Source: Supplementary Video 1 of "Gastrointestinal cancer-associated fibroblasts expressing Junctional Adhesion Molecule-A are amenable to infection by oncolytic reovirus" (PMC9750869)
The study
The authors expose fibroblasts from human and mouse gastrointestinal tumours to oncolytic viruses and test what the reovirus entry receptor JAM-A, including its cytoplasmic tail, does in infection and cell death.

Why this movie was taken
It compares four lines of hPS1, a human pancreatic stellate cell line naturally negative for JAM-A, during exposure to reovirus (MOI 10; strain R124 or the mutant jin-3, which one is not stated for this file). Panels: top left, vector control; top right, full-length JAM-A (fullJAM); bottom left, JAM-A without its cytoplasmic tail (ΔicJAM); bottom right, JAM-A without only the terminal PDZ-domain part of the tail (ΔpdzJAM). Grey is transmitted light; green is the CellEvent Caspase 3/7 reporter, which fluoresces when caspase 3/7 is active, a hallmark of apoptosis. Images every 30 min for about 72 h; clock (h:min:s) at the top right of each panel. Scale bar appears to read 1000 µm.

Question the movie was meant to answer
Does caspase 3/7 become active in the cells during reovirus exposure, when, and does this differ between the four lines?

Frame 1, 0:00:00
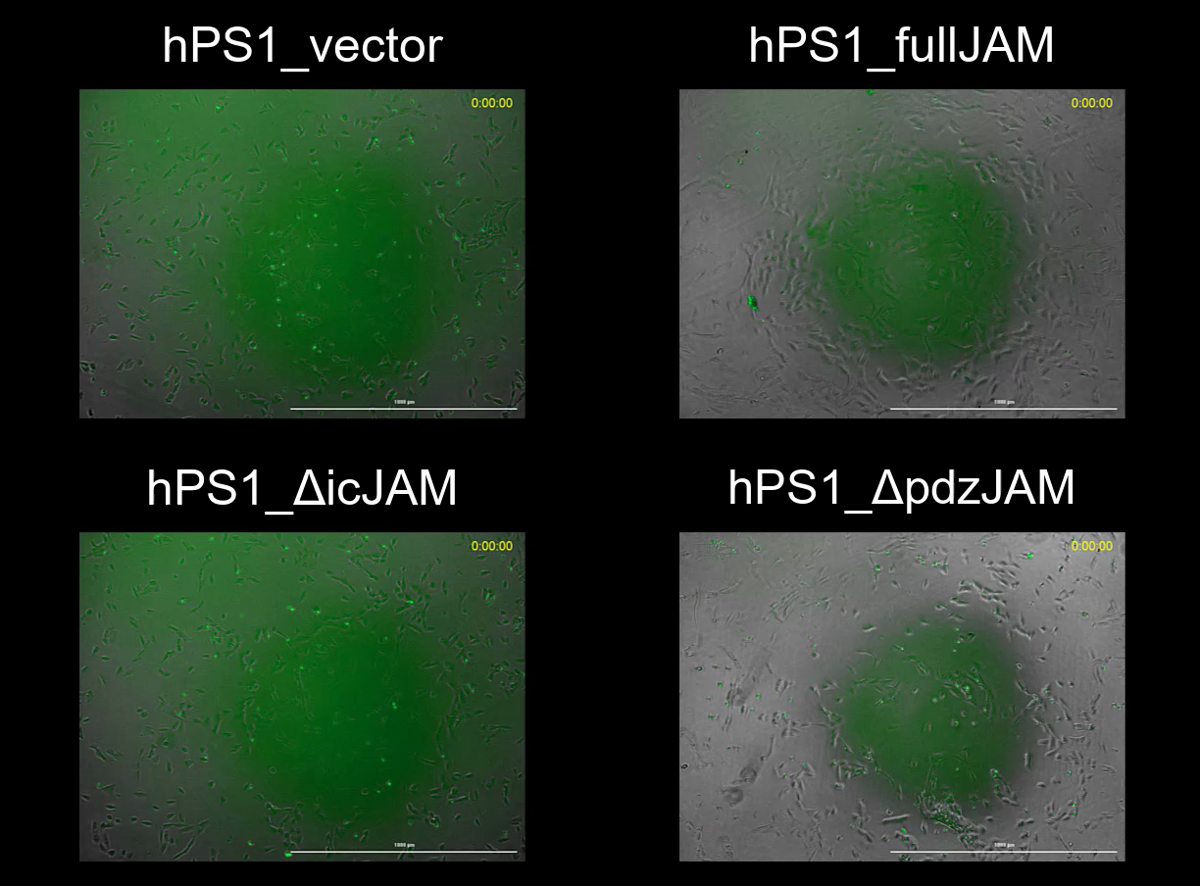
Pancreatic stellate cells are one source of the fibroblasts that build the stroma of pancreatic tumours, and hPS1 naturally lacks JAM-A, the junctional adhesion protein whose outer domain is gripped by reovirus attachment protein σ1. All three JAM-A constructs should keep that outer domain, so the comparison asks whether the cytoplasmic tail, or just its PDZ-binding end, which normally links JAM-A to scaffold proteins, affects what follows binding. In other cells, reovirus is endocytosed, uncoated by proteases and replicates in the cytoplasm, often triggering apoptosis hours to days later. Caspase 3/7 then cuts the DEVD peptide of CellEvent, freeing a dye that lights up on DNA, so a true positive should be a compact, nucleus-sized spot. The strain matters because jin-3 can infect some cells without JAM-A, using sialic acid (PMC3480499).

At the start, most cells in all four lines are attached, with open space between them. FullJAM cells look the longest and most crowded, whereas many vector and ΔicJAM cells are short, compact spindles, with some rounded cells. Scattered bright points, readily seen in vector and ΔicJAM, are probably baseline dying cells or debris, too early to credit to virus replication. The broad central glow follows no cell outlines, so it is background, not caspase activity. Unequal starting density and background will complicate comparisons between lines.

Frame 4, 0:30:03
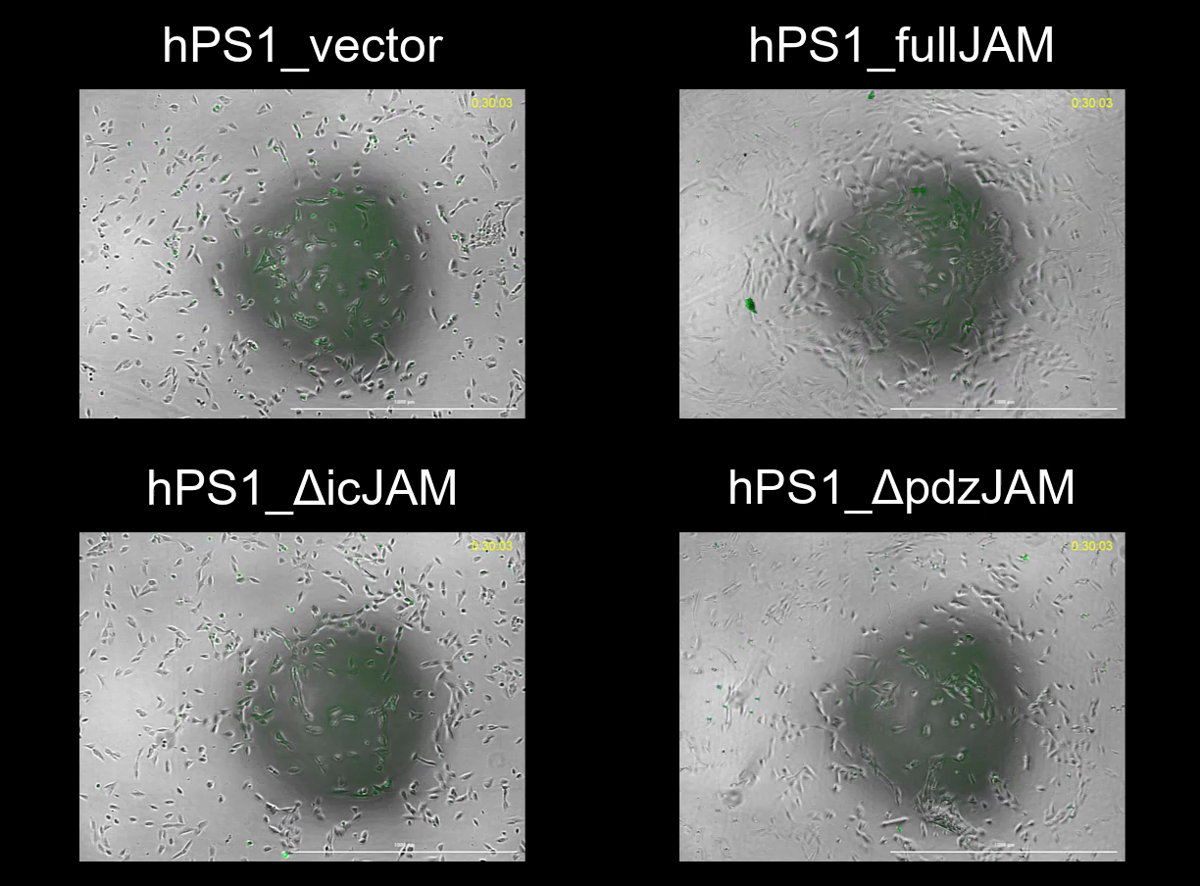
The cells in all four lines show no caspase 3/7 response yet: most remain attached in about the same arrangement, and no line gains a wave of nucleus-sized reporter spots. That fits the infection stage, since in other cells reovirus at 30 min is still binding, entering endocytosis and beginning to uncoat, well before much replication. None of those steps is visible here.

The broad glow and many of the faint points have dropped in every line at once, including JAM-A-negative vector cells, as the transmitted image brightened; this is an imaging or settling change, not caspase shutting off. The weak signal now tracing whole cell bodies in the central shadow is probably autofluorescence or background, because cleaved dye should concentrate in nuclei.

The cells have kept the shapes they started with: many vector and ΔicJAM cells are compact spindles or rounded, whereas fullJAM cells are longer and more continuous. With so little time elapsed, this probably reflects the lines or their plating, not infection.

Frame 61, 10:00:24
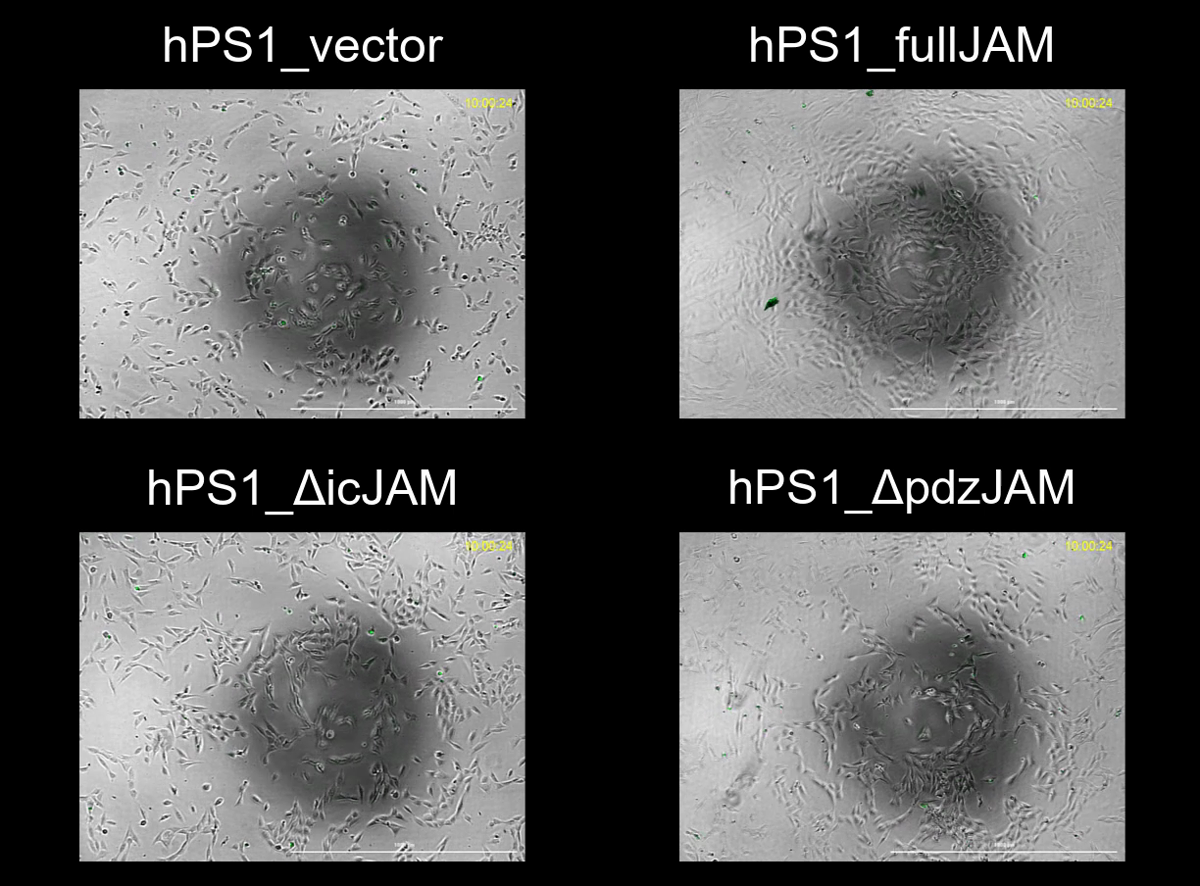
By 10 h, the stellate cells in all four lines are still behaving like living fibroblasts: they remain attached, extend, and shift position among their neighbours. ΔicJAM cells have become longer spindles, so their earlier compact shape was probably incomplete spreading after plating rather than a lasting effect of losing the tail. FullJAM cells now pack more continuously in the centre, through migration, spreading or division, which this view cannot separate.

No line shows a wave of caspase 3/7 activation. Only scattered spots are positive, including one that appears among the JAM-A-negative vector cells and persists for hours, probably a lone apoptotic cell. The weak whole-cell signal fades gradually in every line, which supports the background reading. The large bright clump in fullJAM was there from the start and drifts, so it is probably debris.

In permissive cells, reovirus would by now be making RNA and protein in cytoplasmic factories, usually ahead of widespread apoptosis. Caspase silence therefore cannot yet distinguish failed infection from infection before death.

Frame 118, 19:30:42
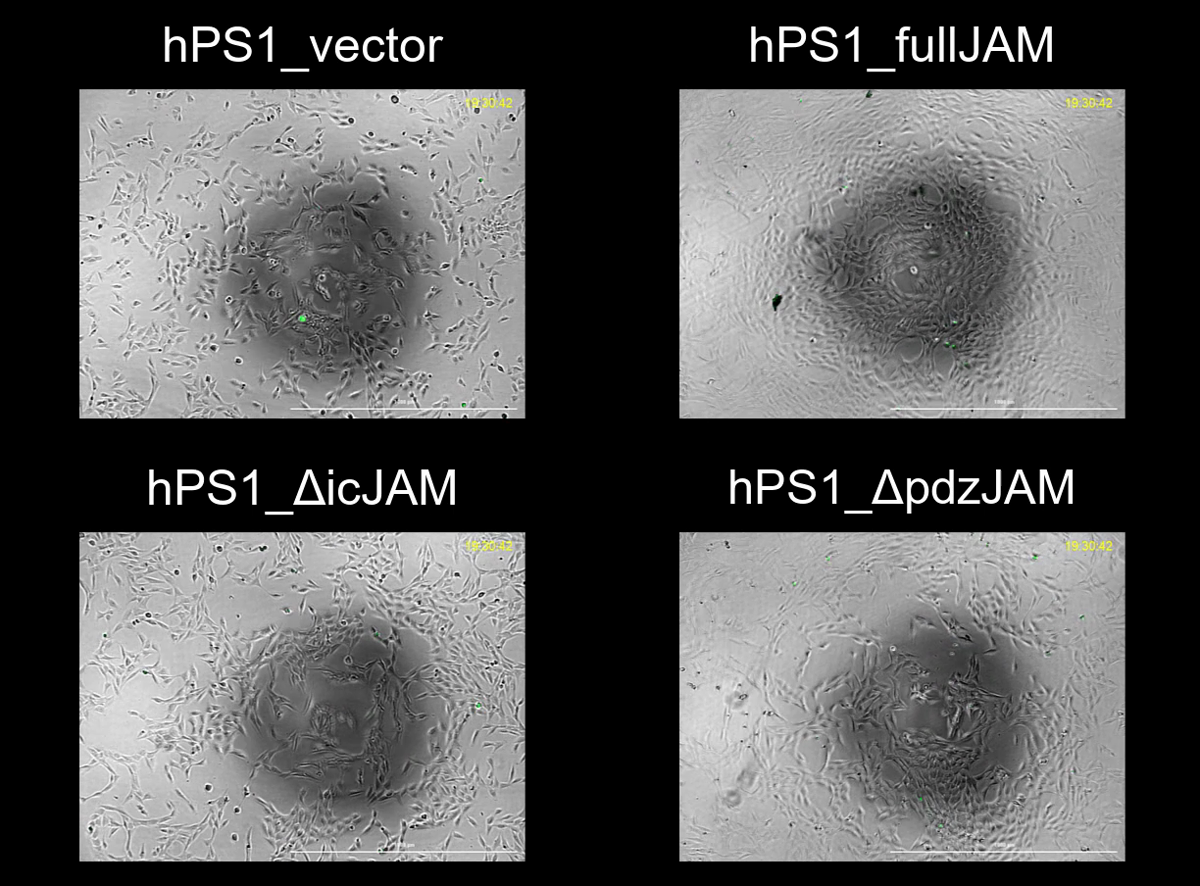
Around 19.5 h, the stellate cells in all four lines are still spreading and repositioning, with no population-wide apoptosis. Vector cells have lengthened from compact spindles, as ΔicJAM cells did earlier, so slow spreading after plating probably explains both. FullJAM cells form a denser, swirling layer around small rounded gaps; division probably contributes, since a few rounded, bright cells appear without reporter signal, though early detachment could look the same.

Caspase 3/7 activation remains sporadic. One rounded vector cell brightens over several hours to about 18 h while being carried roughly 90 µm with the cells around it, so it is probably a dying cell, its cleaved dye held on the DNA, still stuck to moving neighbours. FullJAM cells show brief isolated spots, then a small group along the lower edge of the dense centre: possibly the first local deaths, but too few to separate from ordinary turnover. The fullJAM clump loses its signal, further evidence that it was debris.

In permissive cells, a first reovirus replication cycle would be finishing about now. Survival so far means either limited infection or delayed death, and no line clearly stands apart.

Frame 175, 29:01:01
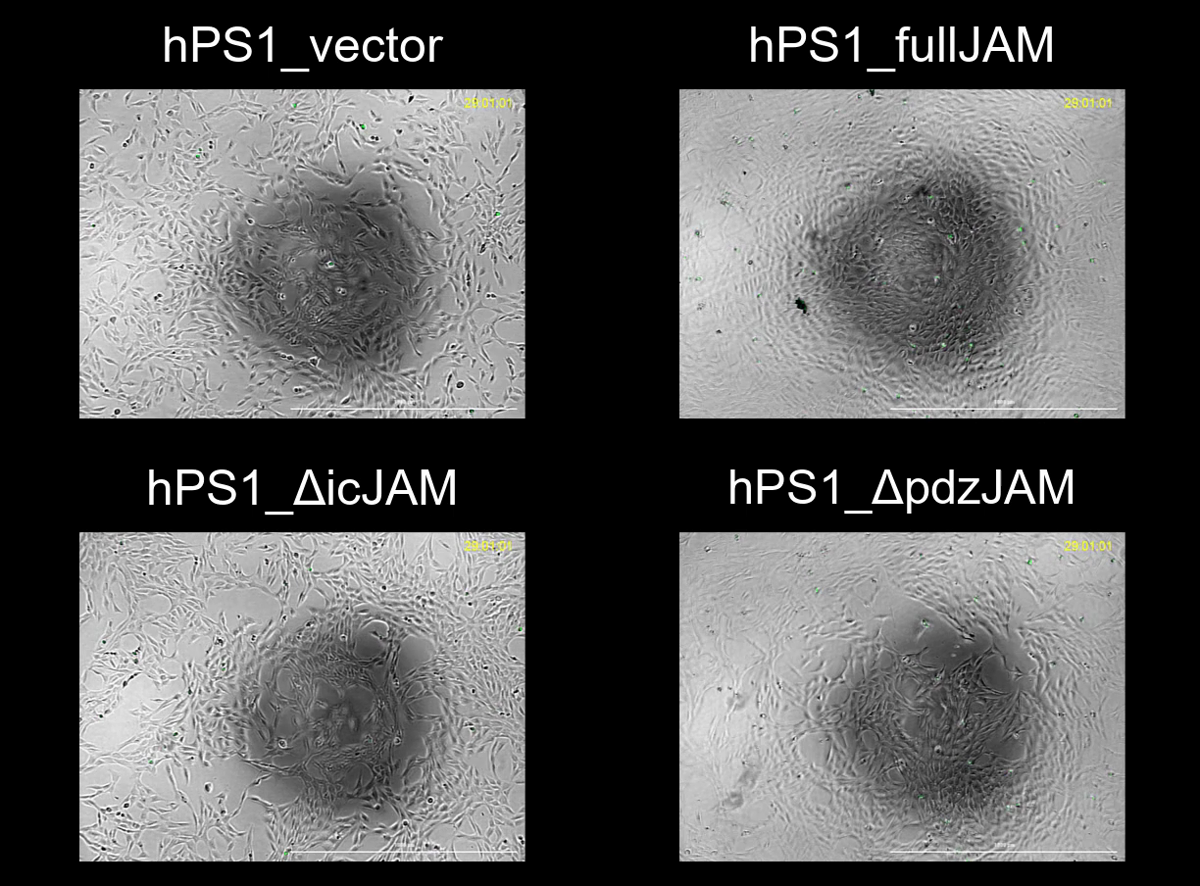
The fullJAM line has begun to stand apart: its caspase 3/7-positive cells have risen above their 20 h level since about 22 h, from fewer than ten to roughly two dozen small, nucleus-sized spots by 29 h. They lie in both the dense centre and the sparser surround, some beside dark, shrunken cells. This scatter suggests individual cells reaching apoptosis at different times, as expected if reovirus infection advances unevenly from cell to cell. Because fullJAM is also the most crowded line, more cells or crowding stress could contribute, and there is no uninfected control here.

Most fullJAM cells survive, and their layer has closed the rounded gaps along its lower edge. Vector, ΔicJAM and ΔpdzJAM cells also fill open space, probably by division as well as migration, with only about five to ten positive spots each. Growth is therefore still outpacing death in every line.

The strong vector spot dimmed within about 1.5 h and was gone by about 26.5 h. A dead cell's signal can thus last for hours but not indefinitely, so spots report recent deaths and undercount the total.

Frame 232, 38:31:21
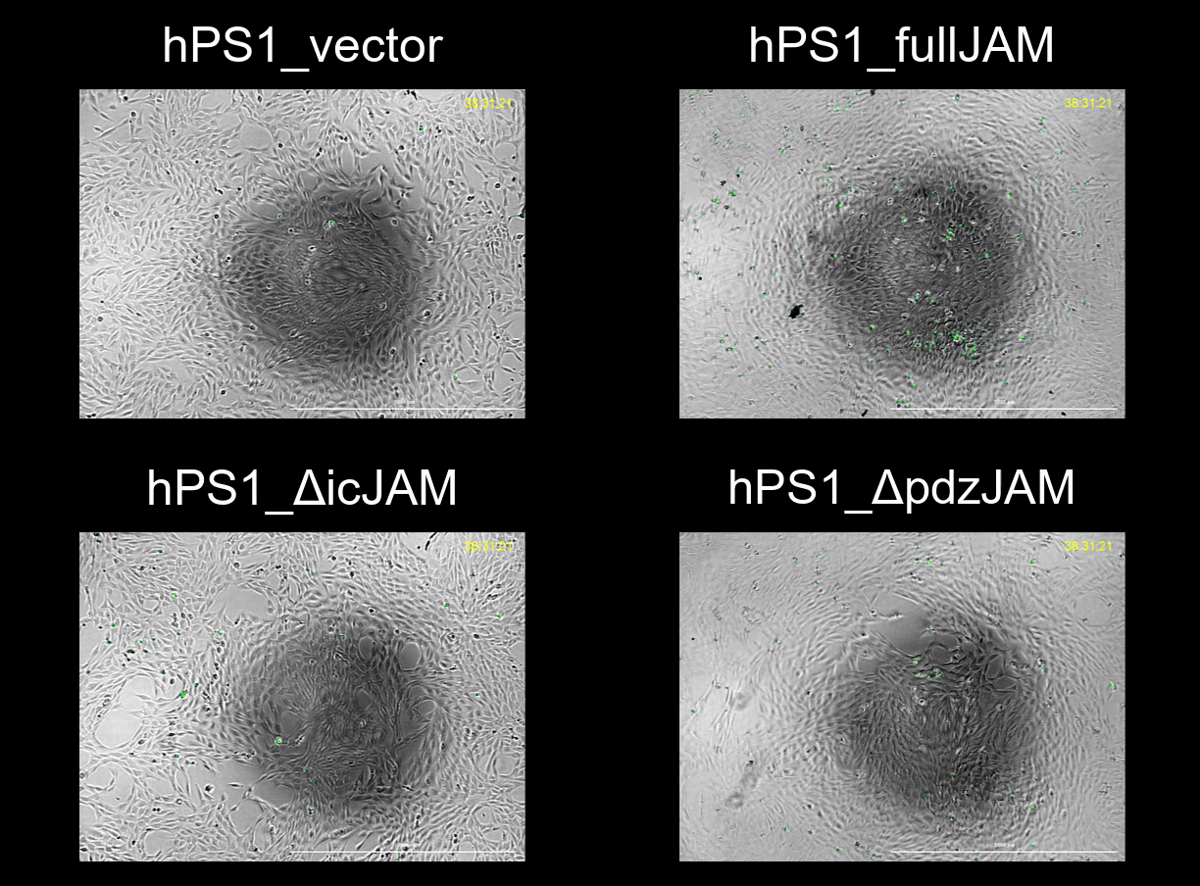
Apoptosis in the fullJAM line has moved from scattered single deaths to a sustained rise: caspase 3/7-positive spots have increased about fourfold since 29 h, to nearly 100. They are densest at the lower edge of the dense centre, where the small group seen at 19.5 h lay, but that cluster holds only about a quarter of them; the rest are spread across the layer. The cluster builds from about 33 h. Progeny virus reaching neighbours could produce such a focus, but so could local stress or dying cells drifting together; virus is not labelled here. More rounded, bright cells also appear in the centre, some beside positive spots and many without signal, so they may be dividing or detaching before caspase activation.

Both truncated lines have begun a much smaller rise. ΔicJAM and ΔpdzJAM cells climb above their own baselines from about 32 h, to some 20 positive spots each, while JAM-A-negative vector cells stay at about five. Vector and ΔpdzJAM cells have meanwhile packed much more closely, which weakens crowding alone as the explanation, though open gaps persist in ΔicJAM. So far JAM-A's outer domain seems enough to permit some death and the intact line dies soonest, but receptor levels are not shown. The fullJAM layer still holds together, so most cells survive.

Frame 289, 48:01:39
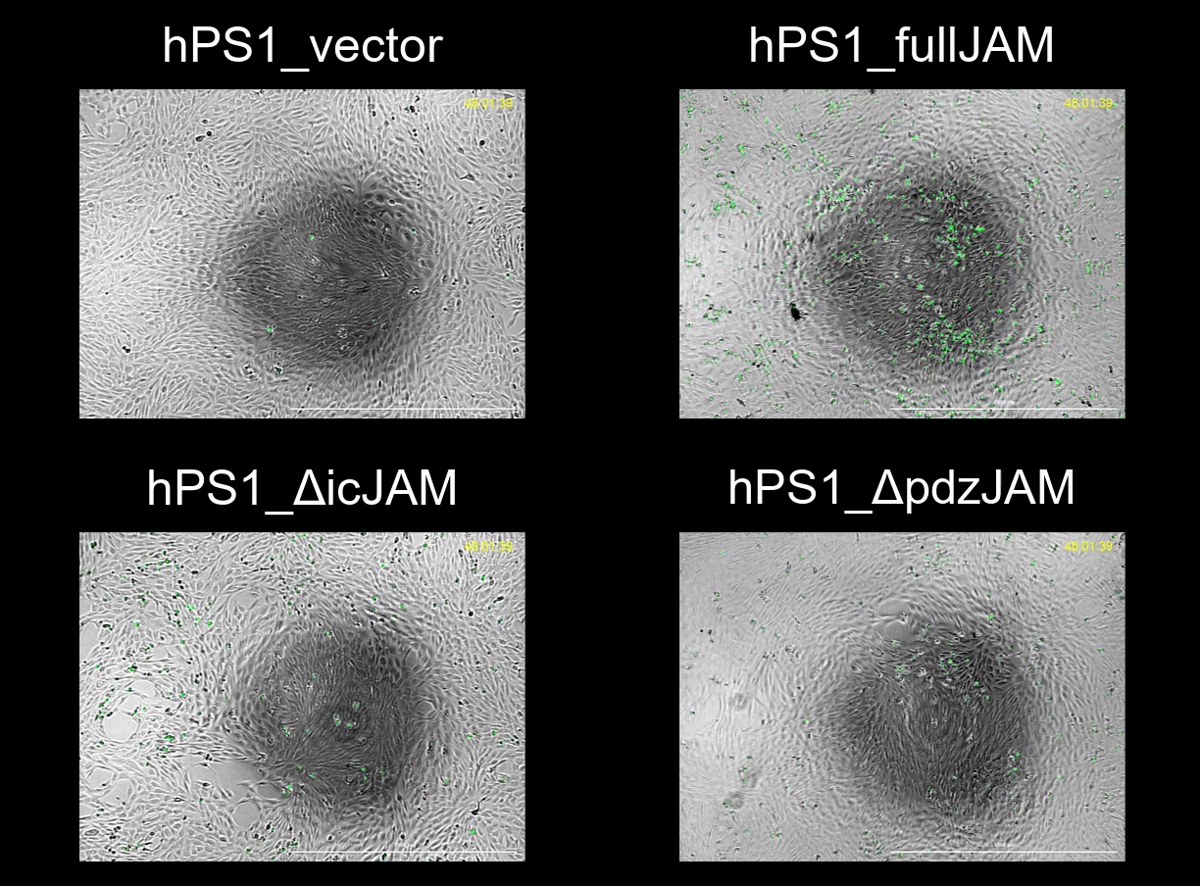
Apoptosis in the fullJAM line is now rising fast from several centres, with positive spots up more than fourfold in 9.5 h. The lower-edge focus widens in place, a patch right of centre builds from about 40 h, and another at the upper left margin from about 41 h, while single positive cells multiply between them. Foci that enlarge where they began fit reovirus released from early infected cells reaching neighbours. However, at MOI 10 most receptor-bearing cells could have been infected in the first round and simply die at different times, and local stress or loosened dying cells gathering remain possible. The fullJAM layer is still largely continuous, so many cells are alive or not yet executing apoptosis.

ΔicJAM cells steepen their slow rise from about 42 h and pass 100 positive spots by 48 h, mostly scattered in the sparse region around the gaps. ΔpdzJAM cells, level with them until about 40 h, fall behind: they reach only about half that number, scattered, with a small group in the upper centre. Vector cells stay nearly silent as they pack tighter. Losing the tail, or only its end, therefore seems to delay or weaken death rather than prevent it, unless receptor level, density or baseline health differs between lines.

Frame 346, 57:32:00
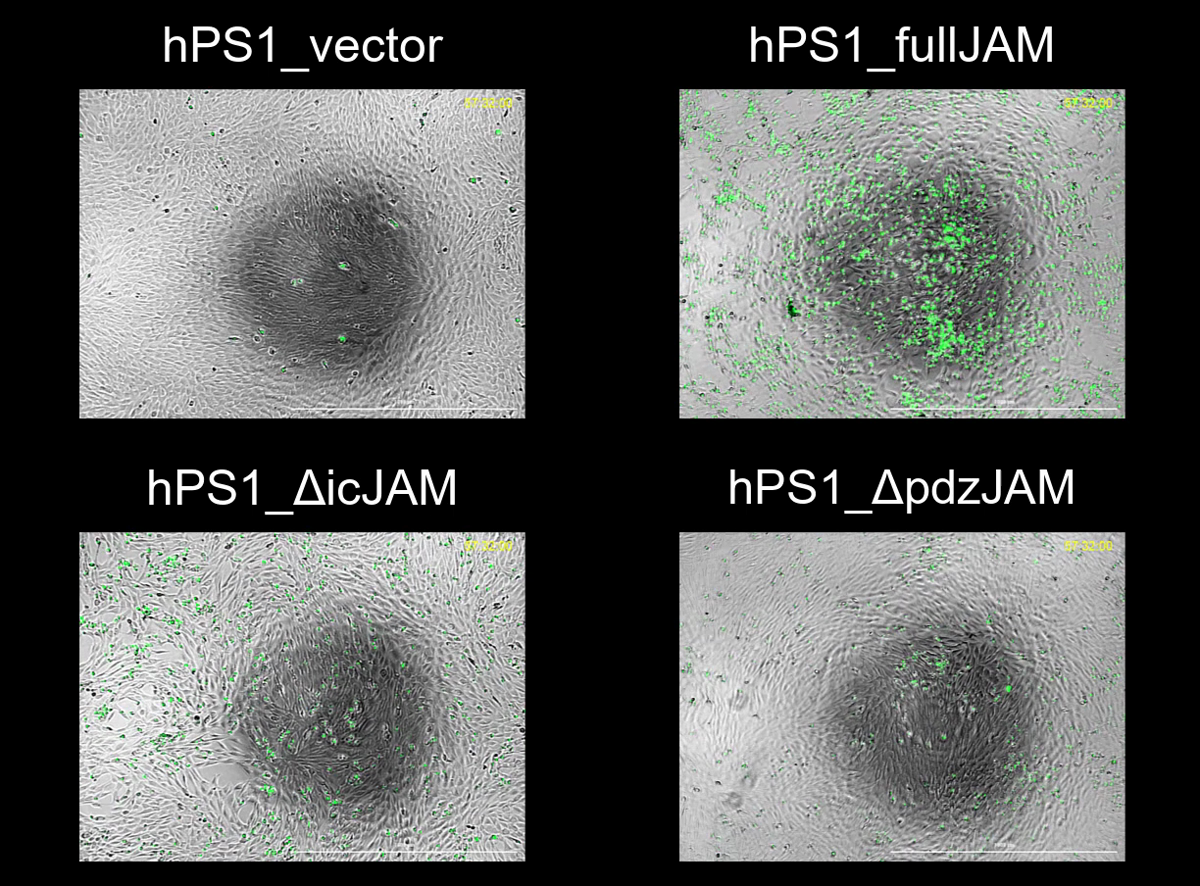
Apoptosis in the fullJAM line has become widespread: caspase 3/7-positive cells now fill the spaces between the earlier foci, their number rising steadily to nearly three times that at 48 h. This fits infections maturing in many cells, perhaps with second-round spread, although virus remains unseen. Elongated cells still form a layer between the spots, so the line is not yet destroyed.

The patches right of centre and at the lower edge have condensed into clumps larger than single nuclei, whereas the upper-left patch gains positives more slowly and blends into its surroundings. Dead cells probably loosen and gather in the first two, and some signal now sits on the dark clump of debris, perhaps from dead cells sticking to it.

ΔicJAM deaths rise about fourfold and reach the centre, while survivors largely close the gaps. ΔpdzJAM positives also rise about threefold, to some 150, scattered over the field with loose groups in the upper centre and at the lower right of the centre. Even JAM-A-negative vector cells edge above their baseline after about 48 h, to nearly 20 in a confluent layer, so some late death needs no JAM-A. Death does not scale simply with tail length, since ΔpdzJAM keeps more tail than ΔicJAM but dies less; receptor level or baseline health could explain this.

